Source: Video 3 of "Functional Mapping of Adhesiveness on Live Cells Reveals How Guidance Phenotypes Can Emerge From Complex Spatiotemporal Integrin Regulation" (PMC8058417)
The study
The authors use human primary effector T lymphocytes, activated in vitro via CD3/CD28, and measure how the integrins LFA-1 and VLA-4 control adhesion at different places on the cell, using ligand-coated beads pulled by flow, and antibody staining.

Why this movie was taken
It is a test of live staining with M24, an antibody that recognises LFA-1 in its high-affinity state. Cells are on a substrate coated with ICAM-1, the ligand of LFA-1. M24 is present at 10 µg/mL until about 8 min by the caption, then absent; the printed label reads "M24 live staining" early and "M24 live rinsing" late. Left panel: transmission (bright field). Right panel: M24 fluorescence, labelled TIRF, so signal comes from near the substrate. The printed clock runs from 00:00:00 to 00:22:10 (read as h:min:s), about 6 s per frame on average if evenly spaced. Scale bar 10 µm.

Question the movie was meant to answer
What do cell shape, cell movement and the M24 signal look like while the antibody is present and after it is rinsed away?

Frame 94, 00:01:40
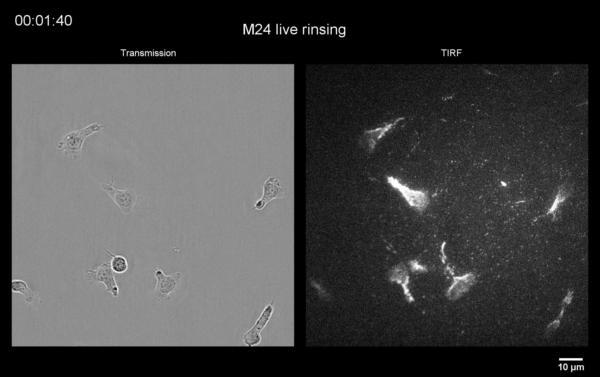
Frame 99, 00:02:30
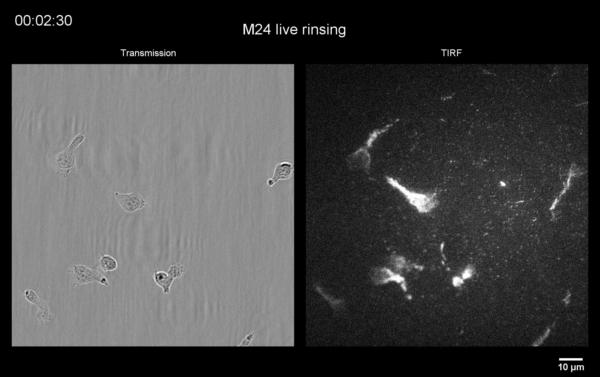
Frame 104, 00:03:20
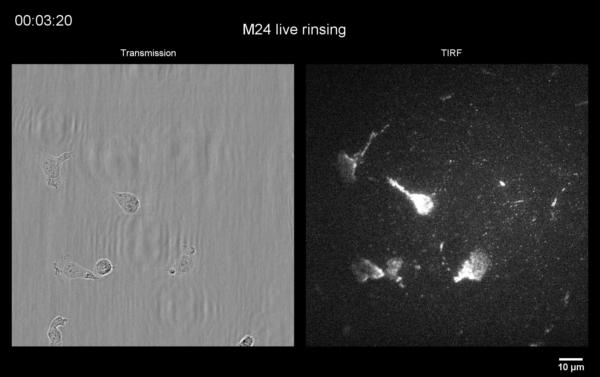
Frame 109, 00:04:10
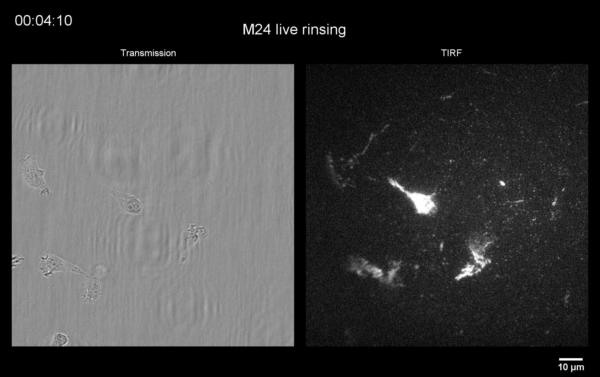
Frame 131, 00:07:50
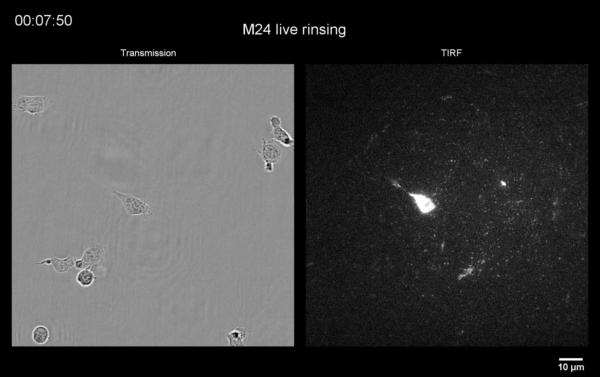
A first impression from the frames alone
A crawling cell leaves nearly all its visible M24 label behind in one pass and emerges with a dark footprint. Seen: the label condenses from a fan-shaped footprint into branched ridges (frames 104-109), the ridges stay fixed on the ICAM-1 (112-118), and the cell crawls tens of µm with no visible footprint. Inference: the labelled pool was transferred to the substrate rather than recycled to the front, while the new contacts use an unlabelled pool. If so, M24 removal from a crawling cell is largely mechanical deposition, not only dissociation. Label lifted or internalised out of TIRF reach could also explain the dark cell.

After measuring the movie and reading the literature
Crawling T cell leaves part of its label behind
One rinsed T cell crawled away from a bright antibody-labelled footprint and looked dark afterwards, but only about a quarter of the signal was left once it had clearly separated, and a second cell lost most of its signal before it moved off.

The claim needs three tests: how much label stays when the cell leaves, whether other cells do the same, and where the missing label goes. The first is imprecise, the second came out against a general claim, and the third cannot be run on TIRF alone.

T cells crawl on ICAM-1 through LFA-1 contacts that they must release at the rear. M24 binds high-affinity LFA-1 and, the authors say, strongly impairs that release.

The event itself is seen. The right-hand cell has a bright fan until frames 104-108. As it moves off, the fan narrows to branched ridges at fixed positions; the rear lobe's half-maximum area falls from 178 to 42 pixels with a centroid shift under two. Once detached, the cell is no brighter in TIRF than matched substrate, with drift and a fixed spot steady. A dark footprint is not special, though: all 10 cell masks away from the edge at frames 160 and 170 were dark too.

How much stayed? By frame 118, with the tail separated, the site holds 21-30% of the peak, and clipping makes that generous. Scored as the visible tail passed each pixel, 69-96% was in place. This rests on tail positions read by eye: a 20 s delay gives about 70%, a 60 s delay about 53%. What remained fell to about a third within two minutes. So a substantial part was probably left and then faded, and thin membrane may still have tied it to the cell.

Does it repeat? The arrested cell is the only other departure measured. It lost over half its label, 82k to 35k, by frame 150 with a cell still above it, and left only a streak. One left-pair cell sat over a labelled patch until about frame 127. So mechanical deposition is supported in at most 1 of 2 measured departures, and not as the general route. Movie 4 has no M24 channel; its long adherent tails are only consistent.

Fading does not need the rinse: a streak in the staining clip fell from 112 to 43 in about two minutes at constant background, although a neighbouring one near a cell fell only from 91 to 75. Dissociation, bleaching and breakdown of remnants are not separated, and transfer of membrane or LFA-1 is inferred.

The source reports the adherent, M24-rich uropod and recovery after rinsing, not the deposit. The nearest paper opened, PMC2994845, already shows T cells that cannot release their rear shedding LFA-1 clusters and mAb 24-positive trails. What is left as new is a live signal budget through washout, from one cell. This is a modest case of a known kind.

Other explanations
(a) Dissociation as the main route, deposit minor: about 30%. For: 21-30% left at frame 118; arrested cell lost over half its label before leaving; TIRF background falls 44 -> 31 by about frame 110 and left-hand cells lose label in the same minutes. Against: the arrested cell barely changed over frames 104-118, when the focal site lost 75%.
(b) Label lifted, retracted or internalised out of TIRF reach: about 25% as the main route. For: ridges narrow, the last streak goes as the tail retracts, one left-pair cell sits over or carries a patch displaced about 12 px in frames 112-122 and gone by 128. Against: signal where the visible tail had already passed; but thin membrane ties cannot be seen. Not excluded.
(c) Artefact of bleaching, focus or light: under 5% for the main event. Steady spot and drift, similar illumination. Debris spots did fall 28% over frames 35-83, and right-hand spots 26 -> 15 by frame 160, so bleaching of dim dye is not separable from dissociation for late fading.

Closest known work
Nearest opened: PMC2994845. Human T lymphoblasts on ICAM-1 with calpain blocked cannot release the rear, elongate and shed LFA-1 clusters; mAb 24 (same antibody as M24, established knowledge) stains the trails, and live Fab imaging shows rupture of the link. Same: labelled high-affinity LFA-1 left on ICAM-1 by a cell with a stuck rear. Differs: calpain block there, probably M24 itself here. Left as new: a live signal budget through washout, in one cell, with fading remnants.
PMC7806483 (opened): integrin-dependent neutrophil trails from elongated uropods; other cell and integrin.
PMC8058417 (source, opened): adherent M24-rich uropod, no deposit.
PMC11473597, PMC5674152 (search openings only): migrasomes on retraction fibres; not opened.

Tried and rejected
Two automatic trackings in transmission failed for the key frames (a check followed fringes; a check lost the cell before 113, took in a second cell from 129, poor mask at 115), so tail positions were read by eye. The first fixed-spot reference lay in the tail path, replaced in a check. My first report gave 69-96% in place at tail passage and called the arrested cell a repeat: the time-shift test widened the first and the in-mask test overturned the second. Arrested-cell segmentation merged with neighbours after 144 and was lost after 150. Searches for T-cell trails, ripping and uropod particles found no closer case.

